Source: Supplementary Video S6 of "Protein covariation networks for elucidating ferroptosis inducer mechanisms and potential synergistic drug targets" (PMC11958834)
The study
The authors examine how a compound from a screen, AX-53802, which induces ferroptosis (iron-dependent cell death), acts on cultured human HEK293 cells, using image-based protein networks and follow-up experiments.

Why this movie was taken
It is the negative control for a pulse-chase experiment on transferrin, the iron carrier taken up through its receptor TfR1; a companion movie shows drug-treated cells. Cells were incubated for 30 min with 10 µg/mL transferrin-AF488 and Hoechst, then filmed during the chase. The supplied description calls this the negative control but also says the chase medium contained AX-53802; this is probably a copying error, so treat the cells as untreated with that caution. Four panels of one field, left to right: Hoechst (nuclei, blue); Tf488 (labelled transferrin, green); SPYactin (SPY555-FastAct for F-actin, orange, supplied in the chase medium rather than preloaded); TD (apparently transmitted light, grey). 20 frames; printed clock 00:00 to 01:06, read as h:min because the stated chase is 0–60 min. Scale bars 20 µm.

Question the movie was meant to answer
Where is the labelled transferrin in control cells, and how, if at all, do its amount and distribution change during the chase?

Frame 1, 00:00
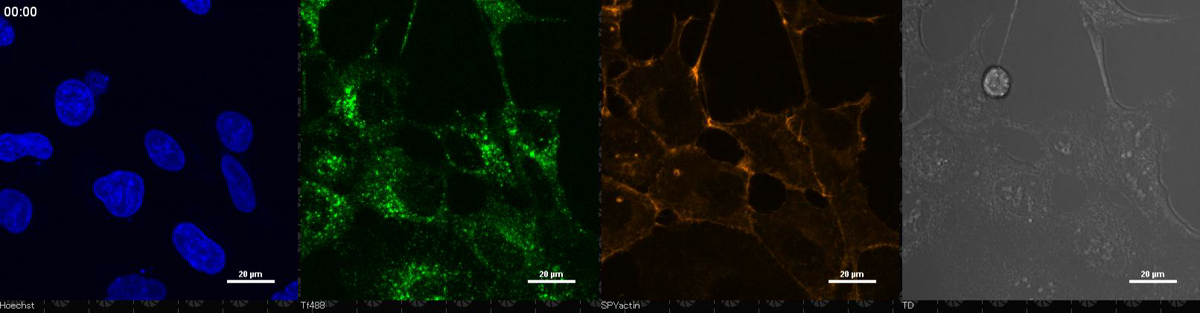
These HEK293 cells take up iron by endocytosis. From other work, iron-loaded transferrin binds TfR1 at the surface and enters through clathrin-coated pits. Acidic early endosomes then strip off its iron, and the iron-free transferrin, still bound to TfR1, returns to the surface, where it is released at neutral pH. The direct route from early endosomes has a half-time of 2–3 min and the route through juxtanuclear recycling endosomes about 10–15 min (PMC2826298), so after a 30 min pulse the label should fill the whole endosomal circuit. The chase asks how quickly cells clear that cohort without drug, the baseline for judging AX-53802, assuming these cells are indeed untreated.

At the start, the cells hold abundant internalised transferrin: Tf488 lies in discrete puncta through the cytoplasm, densest beside some nuclei, where recycling endosomes often gather, and is largely excluded from the nuclei apart from puncta that probably lie above or below them. Puncta also occupy the thin processes. Without endosomal markers, sorting and recycling compartments cannot be told apart. The cells look healthy and adherent, with interphase nuclei, several of them indented or lobed, and F-actin concentrated at the cortex, cell contacts and processes. One rounded, refractile body about 12 µm across coincides with a small Hoechst-positive spot beside a larger nucleus; it is probably a dying or detached cell, already present before the chase.

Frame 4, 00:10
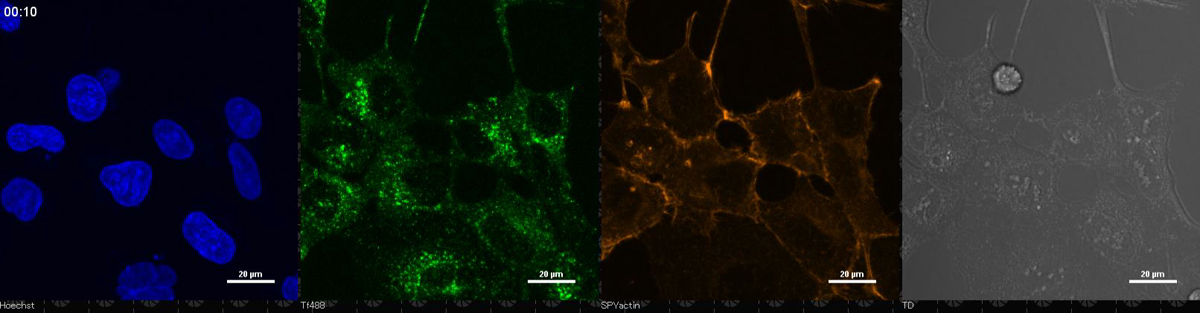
The cells still hold most of their transferrin ten minutes into the chase, although the load is starting to fall. Mean Tf488 over the cells is down only about 5%, but the brightest label has already dimmed by about 15% while the fainter signal holds, so the dense endosomal clusters are the first to change. The loss is clearest around the three-lobed nucleus and in the cells beside the long process; the cell with the oval nucleus has lost almost none, and a dense juxtanuclear cluster persists in the cell under the rounded body. Early return of transferrin to the surface with TfR1 would explain this. AF488 is largely insensitive to endosomal pH, so acidification is an unlikely cause, but bleaching or a small focus change could contribute.

The cells remain attached, with F-actin still concentrated at contacts. The upper actin-lined gap shrinks from about 160 to 95 µm² as neighbouring edges move in, while the gap below it keeps its size and becomes rounder, so the cells are moving their edges locally. The nuclei's shared shift of 5–6 µm is mostly field drift, not migration.

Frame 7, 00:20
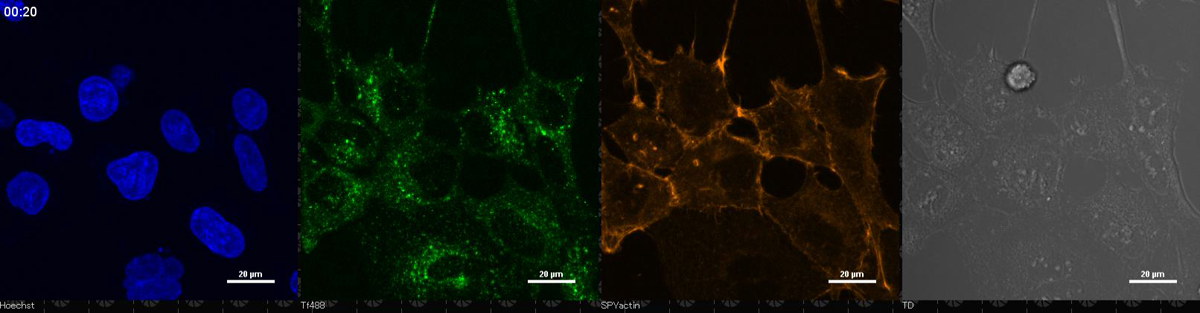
The cells are now losing their transferrin cohort measurably: mean Tf488 has fallen to about 80% of its starting level, and the brightest label to about 70%. Juxtanuclear clusters thin and dim gradually beside the nucleus under the rounded body, and the pair of cells near the right-hand process falls fastest, to about two thirds, without a visible shift of label to the cell surface. This fits TfR1 carrying transferrin from recycling endosomes back to the plasma membrane, where release into the medium would dilute it beyond detection. Many puncta remain, notably in the large lower cell, so clearance is incomplete; bleaching could still contribute.

The cells also keep remodelling their edges: the upper gap between neighbours flattens and halves again to about 45 µm², with F-actin strong along its border, probably through protrusion or changing contact forces, while the gap below it widens slightly. SPYactin brightens across the whole field, so continued probe uptake is likelier than new F-actin assembly. The oval nucleus near the closing gap becomes indented by 00:17 and partly relaxes by 00:20, probably under transient cytoskeletal load. I see no new rounding or death.

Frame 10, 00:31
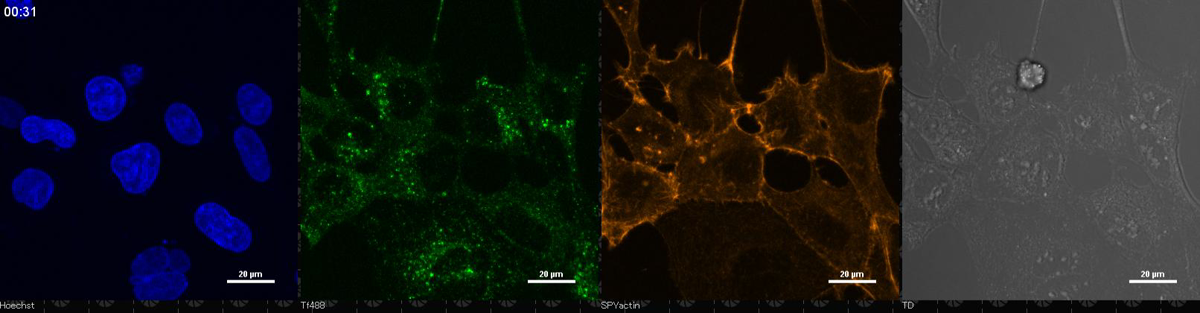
The cells keep emptying their transferrin pool at much the same pace, and about two thirds of the starting Tf488 signal remains. The fine signal between puncta fades, most clearly around the bilobed nucleus, and the juxtanuclear clusters thin into fewer, separate puncta below the rounded body and around the nucleus of the large lower cell. This is consistent with TfR1 continuing to return transferrin to the surface. By half an hour, two or three typical recycling rounds could have passed, so the puncta that remain probably include slower recycling compartments; a small fraction sent toward lysosomes is also possible, and bleaching may account for some of the dimming. There is no build-up of transferrin at the membrane or in one compartment.

The cells remain attached and active at their edges. The small upper gap narrows further, to about 25 µm², while another widens between the left-hand cells with thin strands across it, so contacts are being rearranged locally rather than the sheet retracting. The oval nucleus near the upper gap regains a smooth outline, supporting a reversible deformation. The rounded body turns knobbly, as a blebbing or dying cell would; the Hoechst-positive spot stays registered with it, suggesting it is that body's DNA. No new cell death is visible.

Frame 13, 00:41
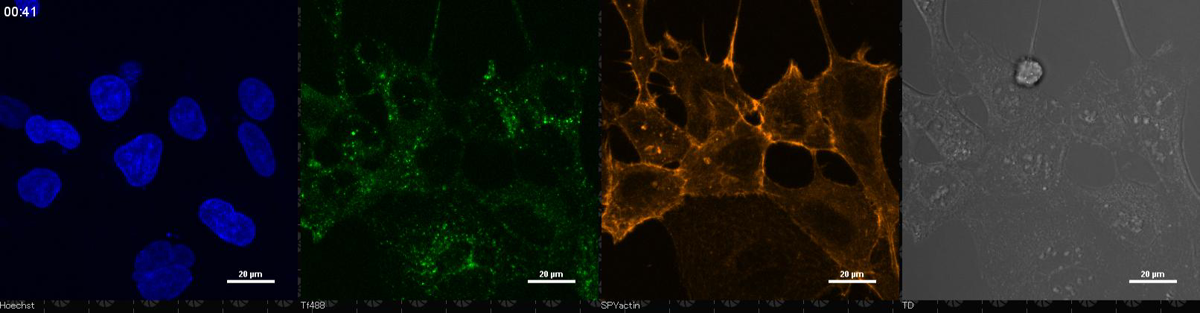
The cells go on losing transferrin steadily, with no sign of slowing, yet more than half of the starting Tf488 signal is still inside them. The fall over these ten minutes is shared: the cells under the rounded body and around the oval, three-lobed and lower lobed nuclei each lose about a tenth to a fifth. In the cell under the rounded body, the cluster thins to a narrow strip beside the nucleus as the left-hand gap opens next to it, so its shape change adds to the apparent loss there. None of the label collects at the plasma membrane. Forty minutes exceeds several typical recycling rounds, so this remnant probably sits in slow recycling endosomes or has partly entered lysosomes; a lysosomal marker would be needed to tell. Bleaching still cannot be excluded.

The cells keep remodelling their actin. The upper gap nearly closes while the cell with the oval nucleus, its neighbour, draws its free edge into a sharp, F-actin-rich point. Transferrin puncta enter that point, so endosomes move with the cytoplasm that fills it. The left-hand gap lengthens with thin strands across it, probably retraction fibres, and a gap near the right-hand cells widens. The oval nucleus beside the closing gap dents again, so the load on it recurs. All the cells stay spread, with no new death.

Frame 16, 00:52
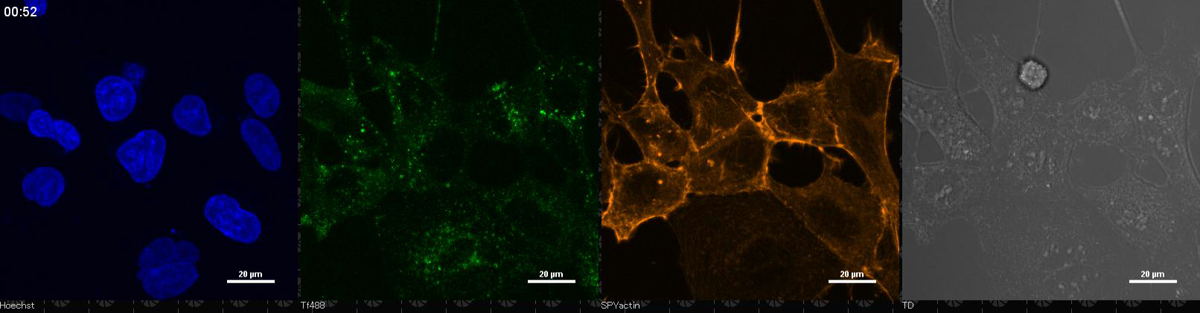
The cells have now lost about half of their starting Tf488 signal after nearly an hour, still at a steady pace. In the large lower cell the patch beside the nucleus weakens into faint, scattered puncta, the largest fall of this interval at about 17%, while a small bright focus stays lodged in the cleft between lobes of its nucleus. This is consistent with continued TfR1 recycling, although bleaching or a focus change could add to it. The cell that had the pointed free edge keeps bright puncta, but its total label falls by about a tenth, so it is clearing too. Its puncta draw closer together as the edge pulls in, so local brightening there probably reflects crowding of endosomes rather than new uptake.

That same cell withdraws its F-actin-rich point and flattens its free edge, so the point was transient. Its oval nucleus becomes indented on a second side and more compact, probably under load from the changing shape. Lower down, the thin band of cell between two gaps stays unbroken and sends an F-actin-rich protrusion into the smaller gap, cutting its open area from about 110 to 70 µm². The cells otherwise stay spread, with no new death.

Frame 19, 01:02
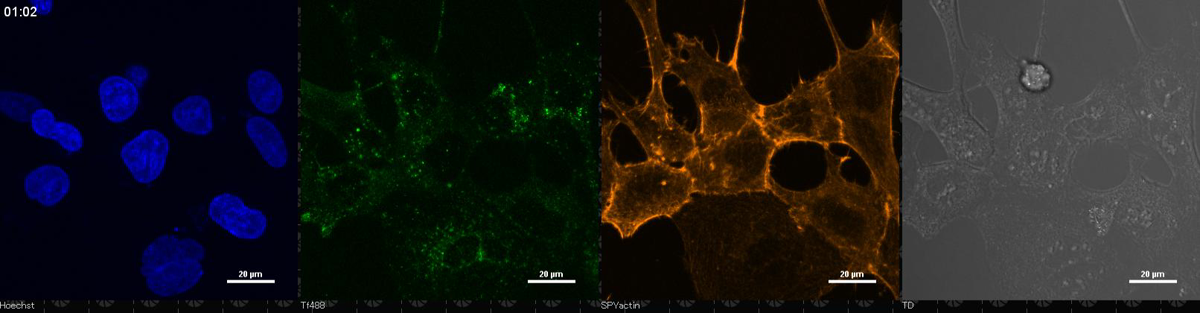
At the one-hour mark the cells still hold a little under half of their starting Tf488 signal, and lose only about a tenth or less of what was left over these ten minutes. The bright cluster in the cell with the oval nucleus and the large puncta in the left-hand cells persist. In the large lower cell, the label is reduced to fine puncta and the small focus between the nuclear lobes. A quickly recycled fraction and a slower residual pool could explain such a slowing, but it is too small and brief to establish one, and bleaching prevents a firm clearance estimate.

The cells remain mechanically active. The cell with the oval nucleus extends short, F-actin-rich spikes from its free edge, probably filopodia, as the gap below it enlarges from about 275 to 345 µm². The protrusion from the band beside that gap spans the smaller neighbouring gap and cuts off a small pocket of it. The oval nucleus, elongated at the start, is now blunt and almost triangular.

A granular, F-actin-positive body appears over the large cell at 00:59, then lies about 25 µm away near the bilobed nucleus at 01:02; it is probably drifting cell debris. No adherent cell is seen dying.

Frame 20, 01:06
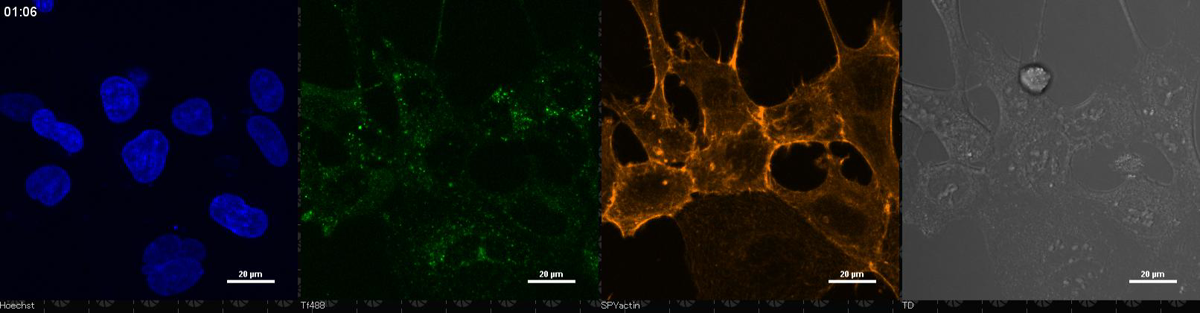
The cells end with about 40% of their starting Tf488 signal, still in cytoplasmic puncta. The label falls by roughly another tenth in these last four minutes in every cell measured at once, which is more likely to include a focus or illumination change than a sudden burst of recycling. The bright cluster beside the oval nucleus stays in place. Across the chase, these cells lost label gradually, with an apparent half-time near 50 min and no clear plateau or build-up at the surface. That fits TfR1 recycling, but it is slower than the 10–15 min half-time reported for the recycling-endosome route (PMC2826298), so slow endosomal or lysosomal pools probably contribute. The drug-treated companion lost only about a third on the same clock; if imaging was matched, bleaching alone cannot explain the loss here.

The cell with the oval nucleus keeps its free edge active, with short F-actin-rich projections entering the gap. The larger knob across the gap is not a protrusion: a granular body matches it in transmitted light, having left the bilobed nucleus and moved another 25 µm or so. Such speed supports drifting debris. The rounded body changes outline again, as it has from frame to frame, but the adherent cells survive to the end.

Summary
Cells import iron by endocytosing transferrin bound to TfR1. From other work, acidic endosomes strip off the iron, and TfR1 returns the empty transferrin to the surface, with half-times of 2–3 min by the direct route and about 10–15 min through recycling endosomes (PMC2826298). At 00:00, after the 30 min pulse, these cells held abundant Tf488 in cytoplasmic puncta, densest beside some nuclei, where recycling endosomes often gather. The load had barely fallen by 00:10, then declined steadily to about 80% at 00:20, 57% at 00:41, 50% at 00:52 and 40% at 01:06, with no clear plateau. The brightest clusters dimmed first. This fits continuing TfR1 recycling plus slower pools, although bleaching and focus shifts were not controlled.

Meanwhile the cells kept rearranging their F-actin-lined edges: one gap nearly closed by 00:41, others widened, and a pointed free edge formed and withdrew by 00:52. The oval nucleus indented and relaxed early, then ended blunt and almost triangular. The rounded body was present from the start, and no adherent cell visibly died.

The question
In these control cells, labelled transferrin stays in cytoplasmic puncta, often juxtanuclear, and largely excluded from the nuclei. Its amount falls gradually, with an apparent half-time near 50 min, but does not reach zero; dense clusters thin into scattered puncta, with no build-up at the plasma membrane. Frames 00:00, 00:20, 00:41 and 01:06 show the decline. The movie answers partly: location and direction of change are clear, but the true clearance rate and the identity of the remnant are not. It shows neither release into the medium nor iron delivery. The description's mention of AX-53802 leaves a doubt about control status, but the drug-treated companion, on the same clock, lost only about a third of its label, and its authors describe this movie as rapid recycling. That supports reading these cells as the control and, if exposures matched, means bleaching cannot account for all of the loss. It is still one field per condition.

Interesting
Neighbouring cells lose similar amounts but keep the label in different forms. From 00:20 to the end, five measured cells or cell pairs all fall to about 45–57% of their 00:20 level. Yet the brightest puncta keep nearly 60% of their starting brightness in the cell with the oval nucleus and the right-hand pair, against about 40% under the rounded body and beside the three-lobed nucleus. Endosomes may be crowded by cell shape, or some cells may have larger slow compartments. I am moderately sure of the difference, less of its cause. Volumetric imaging with TfR1, Rab11 and LAMP1 markers would test it.

The oval nucleus dents repeatedly and loses its elongated shape while its cell reshapes beside a closing gap, suggesting changing cytoskeletal load. The shape changes are fairly certain; their cause is a guess. Mild myosin II inhibition, or imaging the nucleus with lamin and microtubule markers, could identify the force.

The large lower cell has a broad, lobed nucleus, a small separate Hoechst-positive dot beside it and weaker F-actin signal than its neighbours; a transferrin focus persists between its nuclear lobes. The dot could be a micronucleus, and the cell may be polyploid with a thinner cortex, but it may simply lie partly outside the focal plane; confidence is low. Integrated DNA content and confocal stacks would distinguish these.

